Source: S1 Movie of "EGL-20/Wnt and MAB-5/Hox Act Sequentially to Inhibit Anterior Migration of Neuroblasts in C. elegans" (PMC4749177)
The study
C. elegans larvae have two Q neuroblasts, QR on the right and QL on the left, which give rise to neurons through the same pattern of divisions. The authors compare the behaviour of the anterior and posterior daughters (QR.a/QR.p and QL.a/QL.p) in wild type and in Wnt-pathway and Hox mutants.

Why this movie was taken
It is the wild-type reference for the right side, QR. The casIs330 transgene uses the egl-17 promoter to label Q cells: red is mCherry on membranes (myristoylated) and on chromatin (HIS-24 histone); green is GFP fused to the actin-binding domain of moesin, marking F-actin. Larvae were anaesthetised and immobilised. Single panel, spinning-disk confocal, one image every 2 min, 200 min in total. Anterior is left, dorsal is up. No clock, labels or scale bar. Events run about two-fold slower in this imaging than in the authors' still-image series. The paper does not identify the other red objects in the field.

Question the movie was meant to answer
How do the shape, protrusions, F-actin and position of QR and its daughters change over time in wild type?

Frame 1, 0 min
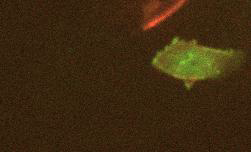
The cell filmed here is QR, the right-side Q neuroblast, which makes neurons while moving anteriorly along the body wall. In wild-type larvae, QR is known to migrate anteriorly and divide into QR.a and QR.p, which keep migrating and divide again, producing neurons and cells that die. Its left counterpart, QL, responds to the Wnt EGL-20 by switching on the Hox gene mab-5, and its descendants go posteriorly. In migrating cells generally, branched actin assembly pushes the leading membrane forward while myosin contraction retracts the rear. This movie sets the wild-type baseline for how the QR lineage uses that machinery, with the moesin probe reporting F-actin and mCherry the membrane and chromatin.

QR appears to be still a single, undivided cell, stretched along the body axis. Its anterior end narrows to a blunt tip with F-actin along the edge, small actin-containing projections extend dorsally and ventrally, and a fainter extension tapers posteriorly. Protrusion is therefore not confined to the front, so QR is probably only partly polarised, although one frame cannot show direction of travel. F-actin also forms patches mid-cell, perhaps cortex seen face-on. No condensed chromosomes are distinguishable, so nothing indicates mitosis yet.

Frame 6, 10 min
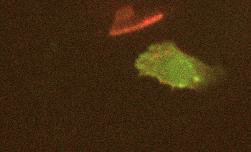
QR is becoming more clearly polarised, replacing scattered projections with one broad anterior-dorsal protrusion. From about 4 min its dorsal side swells into a lobe. The narrow anterior tip persists to 6 min, then merges with this lobe into a wide, thin-looking front by 8-10 min, while the brighter cell body lies behind. The ventral projection thins to a spike and is largely gone by the end. Such a sheet-like front probably reflects branched actin assembly winning over local spikes.

F-actin also redistributes: the mid-cell patches fade by 6 min, and bright foci appear at the posterior-ventral cortex at 8-10 min. These could be contractile or adhesive sites preparing for rear retraction, but myosin is not labelled, and the faint posterior extension remains. The cell's anterior shift is not proof of migration, because the neighbouring mCherry-labelled structure shifts even further the same way, suggesting movement of the animal. QR remains undivided.

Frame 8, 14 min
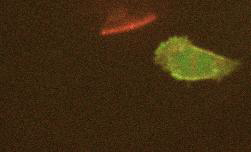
QR is probably entering mitosis while keeping its polarised shape. At 12 min the cell centre shows a diffuse, rounded mCherry zone, and by 14 min a faint mCherry band crosses the mid-cell, perpendicular to the long axis and flanked by two clearer zones. HIS-24 on chromosomes aligned at metaphase would look like this, and would predict an anterior-posterior division. The band is weak, so chromosome separation is needed to confirm it.

The cell has not rounded up: the broad anterior-dorsal protrusion stays ruffled, with a small F-actin spot at its edge by 14 min, and the posterior process is now a distinct taper. The posterior-ventral foci fade as F-actin lines the ventral cortex more continuously, perhaps reflecting mitotic cortical reorganisation; rear retraction did not follow.

QR's front and rear both shift posteriorly, opposite to the mCherry-labelled neighbour. This is probably tissue movement rather than migration, and it shows that neighbour is not a fixed reference, weakening my earlier comparison.

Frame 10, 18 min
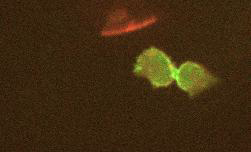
QR divides into an anterior daughter, QR.a, and a posterior daughter, QR.p, confirming the mitosis and division axis suggested by the faint chromatin band. At 16 min F-actin concentrates at opposite dorsal and ventral points of the mid-cell cortex, with hardly any furrow. This is what a contractile ring looks like in side view. By 18 min the furrow has narrowed to a thin, F-actin-rich neck, so most ingression took about one frame interval. Myosin probably drives it, as in other animal cells. The daughters are still joined, so abscission is not shown, and the separating chromosomes are not clearly resolved.

QR.a looks somewhat larger and inherits the front: its dorsal ruffles have smoothed, but an F-actin focus remains at its anterior edge. QR.p rounds up yet keeps a faint posterior taper. The pair lies more anterior and ventral relative to the mCherry neighbour, but that neighbour also moves, so this does not establish migration.

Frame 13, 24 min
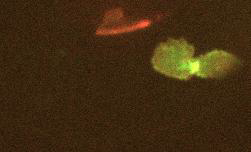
QR.a and QR.p are finishing cytokinesis and resuming protrusive activity. The F-actin-rich neck is a thin bridge at 20 min. By 22-24 min it is shorter and the daughters have drawn together around a compact site strong in both F-actin and membrane mCherry. This probably combines remnants of the contractile ring and midbody with closely apposed daughter membranes. Abscission cannot be resolved, so they may still share cytoplasm.

QR.a becomes ruffled from 20 min, with brief ventral spikes. By 24 min it spreads into a broad, thin-edged dorsal lobe while its ventral side smooths, suggesting that mitotic cortical tension has relaxed and actin-driven protrusion has restarted. Its anterior F-actin focus is gone by 20 min, so the front it seemed to inherit was not stably kept. QR.p rounds further, then lengthens again into a posterior taper, without a comparable lobe.

Both daughters shift posteriorly while the mCherry neighbour moves slightly anteriorly; tissue movement remains more likely than reversed migration.

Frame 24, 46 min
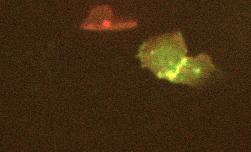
QR.a and QR.p stay pressed together and build a broad cell-cell contact, while QR.a explores its surroundings without clearly advancing. The compact site at the old neck widens by 28 min into a band strong in F-actin and membrane mCherry. It varies in shape but lasts to 46 min, so a persistent, probably adhesive, interface now explains it better than ring or midbody remnants alone. Two apposed membranes would also add their signals, and abscission remains unresolved.

QR.a becomes angular, with an anterior point at 36-38 min and a dorsal corner from 38 min. Its margins are thin and F-actin-poor around a thicker body, so protrusion is shifting rather than fixed on one front. F-actin lines its ventral cortex at 42 min, then breaks into patches near the contact. QR.p stays smaller and less protrusive, but gains an F-actin focus and a small dorsal lobe by 46 min.

QR.a's front moves anteriorly about as far as the mCherry neighbour, so net migration is not evident. QR.p's rear moves slightly further, compacting the pair.

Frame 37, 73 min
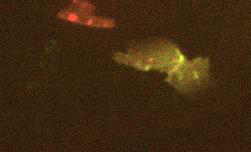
QR.a now commits to one anterior front, where before it probed in several directions. Its dorsal corner is still present at 57 min and rounded off by about 61 min, while an anterior-ventral lobe rich in membrane mCherry but poor in F-actin, except for patches along its rim, spreads ahead of the thicker body. By 73 min the lobe has become a narrow tongue, extending fastest after 65 min, by about a fifth of QR.a's length. Actin assembly at the rim probably drives it. mCherry foci near its base at 61-69 min could be membrane folds or vesicles.

The mCherry neighbour shifts anteriorly until about 65 min but hardly moves while the tongue advances, and the contact with QR.p does not follow the front. QR.a is therefore lengthening, and tissue drift cannot explain the late advance, but its cell body has not clearly translocated.

QR.p stays compact, with shifting dorsal projections and a transient ventral spike. F-actin at the contact loosens at 55-63 min into a broad mesh spreading over QR.p, gathers into a tighter band by 65-67 min, and lies mainly dorsally by 73 min. A ventral cleft opens between the daughters from 61 min. The interface is thus being remodelled, though the cells remain attached.

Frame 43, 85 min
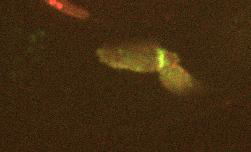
QR.a keeps its anterior front, while F-actin at its contact with QR.p is drawn into one compact plate. By 77 min the narrow tongue has become a rounded lobe, rich in membrane mCherry but F-actin-poor inside, with F-actin at its rim and base. It persists to 81 min, and by 83-85 min it can no longer be told apart from a smooth, tapered cell. This could be a thin lamella being filled by cytoplasm, but the signal from the whole cell drops by 85 min, so a change of focal depth may explain part of it; a bleb is also possible for the lobe itself.

F-actin at the contact goes from patches at 75 min to a continuous band at 77 min, and a sharp, straight plate at 85 min, without losing brightness. The plate could be an adhesive junction under tension or the rear cortex of QR.a lying against QR.p; one marker shared by both cells cannot separate these. QR.p extends a ventral spike to 83 min, with an mCherry focus near its base, and keeps its posterior taper.

Both cells shift anteriorly, but less than the mCherry neighbour, so independent migration is still not shown.

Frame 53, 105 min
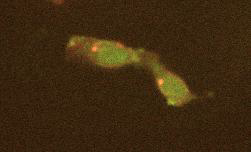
QR.a and QR.p move apart as their broad contact narrows to a neck. Until 91 min QR.a's rounded body sits against QR.p behind a thin, F-actin-poor anterior lobe. QR.a's front and body then lie progressively further anterior, and by 105 min only a narrow, faint neck links the daughters. QR.p's body barely advances, so whole-animal drift cannot easily explain the separation. The mCherry neighbour shifts anteriorly about as far as QR.a's body, however, so QR.a's true speed remains uncertain and QR.p may partly be lagging behind moving tissue.

F-actin at the contact curves around QR.a's rear at 89-91 min, which places much of it in QR.a's rear cortex. It stays as a compact, very bright plate until 97 min, then falls steeply from 99 min and is dispersed by 105 min. The contact thus loses its F-actin as it gives way, perhaps after a last contraction of QR.a's rear, although myosin is not labelled.

Ventral F-actin ruffles appear along QR.a at 99-101 min, partly a focus effect. QR.p's dorsal projection becomes drawn into the neck, through its own protrusion or pulling by QR.a, while its thin posterior process persists.

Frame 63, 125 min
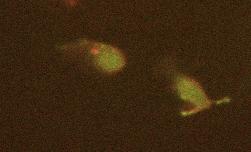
QR.a and QR.p draw out their last visible connection into a thread. At 107-111 min F-actin concentrates at QR.a's rear beside the neck, consistent with local contraction. The link thins to a thread by 113 min, carries an F-actin bead at 115 min, and is barely detectable at 119-121 min. It is not visible at 123-125 min, but the facing parts of the cells are then out of focus, so a break is not established. The thread could be a retraction fibre or a late cytokinetic bridge, and the timing of abscission remains unresolved.

QR.a and QR.p both shift anteriorly until about 111 min, QR.a with F-actin patches in its ruffled front, then QR.a stalls as its rear rounds. Much of the later gap comes from QR.p shifting posteriorly. Loss of tension may contribute, but tissue movement is likely, since QR.a also drifts back slightly after 119 min.

QR.p makes its own anterior-dorsal lobe, which supports active protrusion as well as pulling. Its ventral F-actin ruffles at 115 min give way to an F-actin-tipped process by 121-125 min, and its posterior process becomes distinct, so QR.p remains multipolar. Both anterior fronts fade by 125 min through defocus, so their retraction is not shown.

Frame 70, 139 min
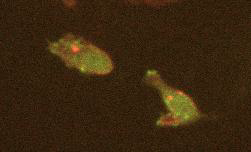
QR.a and QR.p each keep a distinct anterior front, with QR.a the more simply polarised. Both fronts are sharp again at 127 min. A faint thread, carrying membrane mCherry and a little F-actin, still spans the daughters at 127 min. It is not seen from 129 min, even at 131 min when both cells are in good focus, so the last visible link is probably lost about now.

QR.a keeps a ruffled lobe rimmed with F-actin, and by 139 min its body extends into the base of that lobe as its rounded rear advances, mostly after 133 min. The mCherry neighbour barely shifts meanwhile, which supports real movement. QR.p moves anteriorly too and the gap widens only slightly, so both daughters may be migrating, or tissue near them may be moving independently of the neighbour.

QR.p's broad anterior lobe narrows to an F-actin-tipped club and its ventral process persists. Its posterior process comes and goes between frames, clearest at 129 and 135 min when the anterior front is softer, so it probably lies at another depth. F-actin along its concave anterior-ventral side is strong at 131 and 137 min, perhaps marking contraction or adhesion. The mCherry focus near each front's base is probably a membrane compartment; neither cell shows signs of mitosis.

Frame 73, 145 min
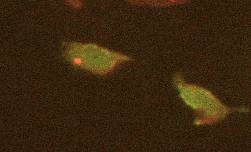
QR.a and QR.p probably turn or change depth here, so their anterior fronts drop out of view without clear evidence of retraction. QR.a's ruffled lobe appears as two thin, F-actin-poor projections at 141 min and is soft at 143 min. At 145 min QR.a has a blunt front and a short posterior taper pointing toward QR.p, yet it is at least as long end to end as at 139 min, so it has not contracted. Its mCherry focus now lies on the ventral side, which fits rotation or internal transport.

QR.p's anterior club fades to a stub. Its ventral process, lined with F-actin, is long until 143 min and looks shorter at 145 min, while its posterior process sharpens from a faint trace into a long, thin extension. The front and posterior process have alternated in sharpness before, so this more likely reflects depth than a switch of protrusive pole.

QR.p's body jumps posteriorly between 143 and 145 min, whereas QR.a's body barely moves and the mCherry neighbour hardly shifts. Uniform drift cannot explain this; local tissue stretching or rotation is probable, and could also draw out QR.a's taper. Net forward progress of either cell cannot be judged over these few minutes.

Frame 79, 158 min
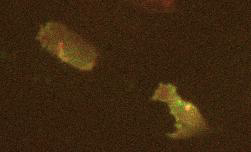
QR.a and QR.p both keep anterior-dorsal fronts, so their forward polarity has survived the disturbance just before. QR.p's front and posterior process come and go reciprocally: the front is clear at 149 and 158 min, the process at 147 and 154-156 min. They probably lie at different depths, so this does not show protrusion alternating between poles. By 158 min QR.p's front is a large, F-actin-rimmed fan on a neck, consistent with real expansion through actin assembly. F-actin puncta line its concave anterior-ventral side, perhaps adhesion or contraction sites, and the ventral process persists.

QR.a loses its posterior taper by 147 min and rounds its rear, then advances mainly after 152 min. By 158 min it is elongated, with a ruffled front and F-actin along its ventral rear. Its front moves further than the mCherry neighbour, which supports extension, but much of the shared anterior shift is probably tissue movement. Neither daughter shows a furrow or mitotic rounding.

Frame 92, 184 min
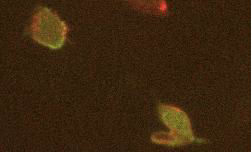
QR.a draws in its rear and becomes compact, while QR.p shifts protrusion from its anterior-dorsal front to an anterior-ventral lobe. QR.a's rear advances more than twice as far as its front, so the cell gradually loses about a quarter of its length between 158 and 180 min. On the way, at 172-176 min, short spikes and ruffles appear around much of its edge, including a longer ventral spike at 172 min, so it briefly gives up its single front. By 180-184 min it is compact, with F-actin along its ventral-posterior cortex. Actomyosin contraction probably brings up the rear. QR.a's rear also outpaces the mCherry neighbour, which supports real translocation.

QR.p's dorsal fan shrinks to a thin stalk by 166 min and a short taper by 184 min. Its ventral process widens into a lobe rich in membrane mCherry inside, divided from the body by a deep cleft. The F-actin-beaded posterior process recurs at 162, 170, 180 and 184 min, probably varying with focus. QR.p shifts back and forth, lying furthest posterior at 176 min and anterior again by 180 min, probably partly through tissue movement. The gap between the daughters widens overall. Compaction could precede QR.a's division, but no mitotic chromatin or furrow is distinguishable.

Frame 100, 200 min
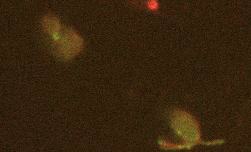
QR.a divides unequally along an oblique anterior-dorsal to posterior-ventral axis, confirming that its compaction preceded mitosis. At 186 min QR.a is compact, with F-actin-bearing projections and mCherry foci around its cortex but no furrow. At 188 min a deep furrow, rich in F-actin, separates a small anterior lobe from a larger posterior one, and by 190 min a spherical QR.aa touches a larger QR.ap. Ingression thus takes about 2-4 min, as fast as QR's own division. QR.aa covers roughly a third of QR.ap's projected area. In earlier work, myosin lies on the anterior side of the dividing QR.a, where the small daughter forms; Q.aa normally dies, while QR.ap becomes the AQR neuron (PMC11125515). No death is visible here. F-actin lines QR.aa's cortex at 190-194 min, and a focus persists between the daughters at 196-200 min, probably ring or midbody remnants, although both are blurred by 200 min. Abscission is unresolved, and neither daughter migrates clearly anteriorly.

QR.p stays undivided and multipolar. Its thin dorsal stalk is distinct at 186 min but then lost from view, partly through focus. Its ventral lobe narrows by 190 min into an F-actin-lined process, opposite a longer, beaded posterior one. QR.a's lineage therefore divides ahead of QR.p's in this animal.

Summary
The QR lineage couples division to actin-based movement. QR first replaces scattered projections with a broad anterior-dorsal protrusion (0-10 min). It then divides along the anterior-posterior axis at 16-18 min without fully rounding, using an F-actin-rich furrow. QR.a and QR.p resume protrusion by 24 min but share a broad, F-actin-rich contact until about 97 min. QR.a probes in several directions, commits to an anterior front (55-73 min), then separates from QR.p as the contact loses its F-actin (97-105 min). The contact narrows to a thread, last seen at 127 min. Front assembly by actin and rear contraction by myosin probably drive this, although myosin is not labelled. QR.p remains multipolar, with anterior, ventral and posterior processes that partly come and go with focus. QR.a's rear catches up and the cell compacts (158-184 min), then cleaves at about 188 min into a small anterior QR.aa and a larger QR.ap. QR.p is still undivided at 200 min.

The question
Partly. Shape, protrusions and F-actin are answered well. QR is polarised but not exclusively at its front (0-10 min), and F-actin concentrates at the furrow and then the daughter contact (16-97 min), along front rims, sometimes at the rear cortex, and at QR.a's own furrow (188 min). QR.a develops one dominant anterior front (55-73, 127-139 min), whereas QR.p keeps several processes (125-200 min). Position is less clear. The widening gap between the daughters (85, 145, 200 min) shows relative displacement that uniform drift cannot produce. The best evidence for active movement is QR.a's front advancing at 65-73 min, and its rear at 127-139 and 158-184 min, while the mCherry neighbour moves little. At 85-105 min, by contrast, QR.a and that neighbour shift about equally. True speeds and QR.p's net path remain uncertain because tissue and focus shift. One animal cannot show wild-type variability.

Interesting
1. The daughters' F-actin-rich contact long outlasts furrowing, and a thread persists to 127 min. In the companion wild-type film of the left side, QL.a and QL.p also keep a bright contact and stay together to its end at 250 min, so a lasting contact is not special to QR; letting go may be what differs. Late abscission or adhesion could hold QR.a back. Persistence is fairly certain; the cause is not. Midbody and junction markers, photoactivated cytoplasmic GFP, and laser cutting of the link would separate these possibilities.

2. QR.a's advancing lobe is rich in membrane mCherry but F-actin-poor inside, with a patchy F-actin rim (55-81 and 89-91 min). It could be a thin lamella or partly pressure-driven, like a bleb. I am moderately sure of the pattern, not the mechanism. Faster volumetric imaging with Arp2/3 and myosin reporters, plus acute inhibition of each, would test this.

3. A compact mCherry focus recurs near the base of the front in both QR.a and QR.p; in QR.a it lies ventrally at 145 min. It may be an endosome or lysosome, perhaps recycling membrane for protrusion, though a chromatin fragment is possible. The focus is clear; its identity and function are guesses. RAB-5, RAB-11 and lysosomal markers, with separately coloured histone, would identify it; blocking recycling in Q cells would test function.

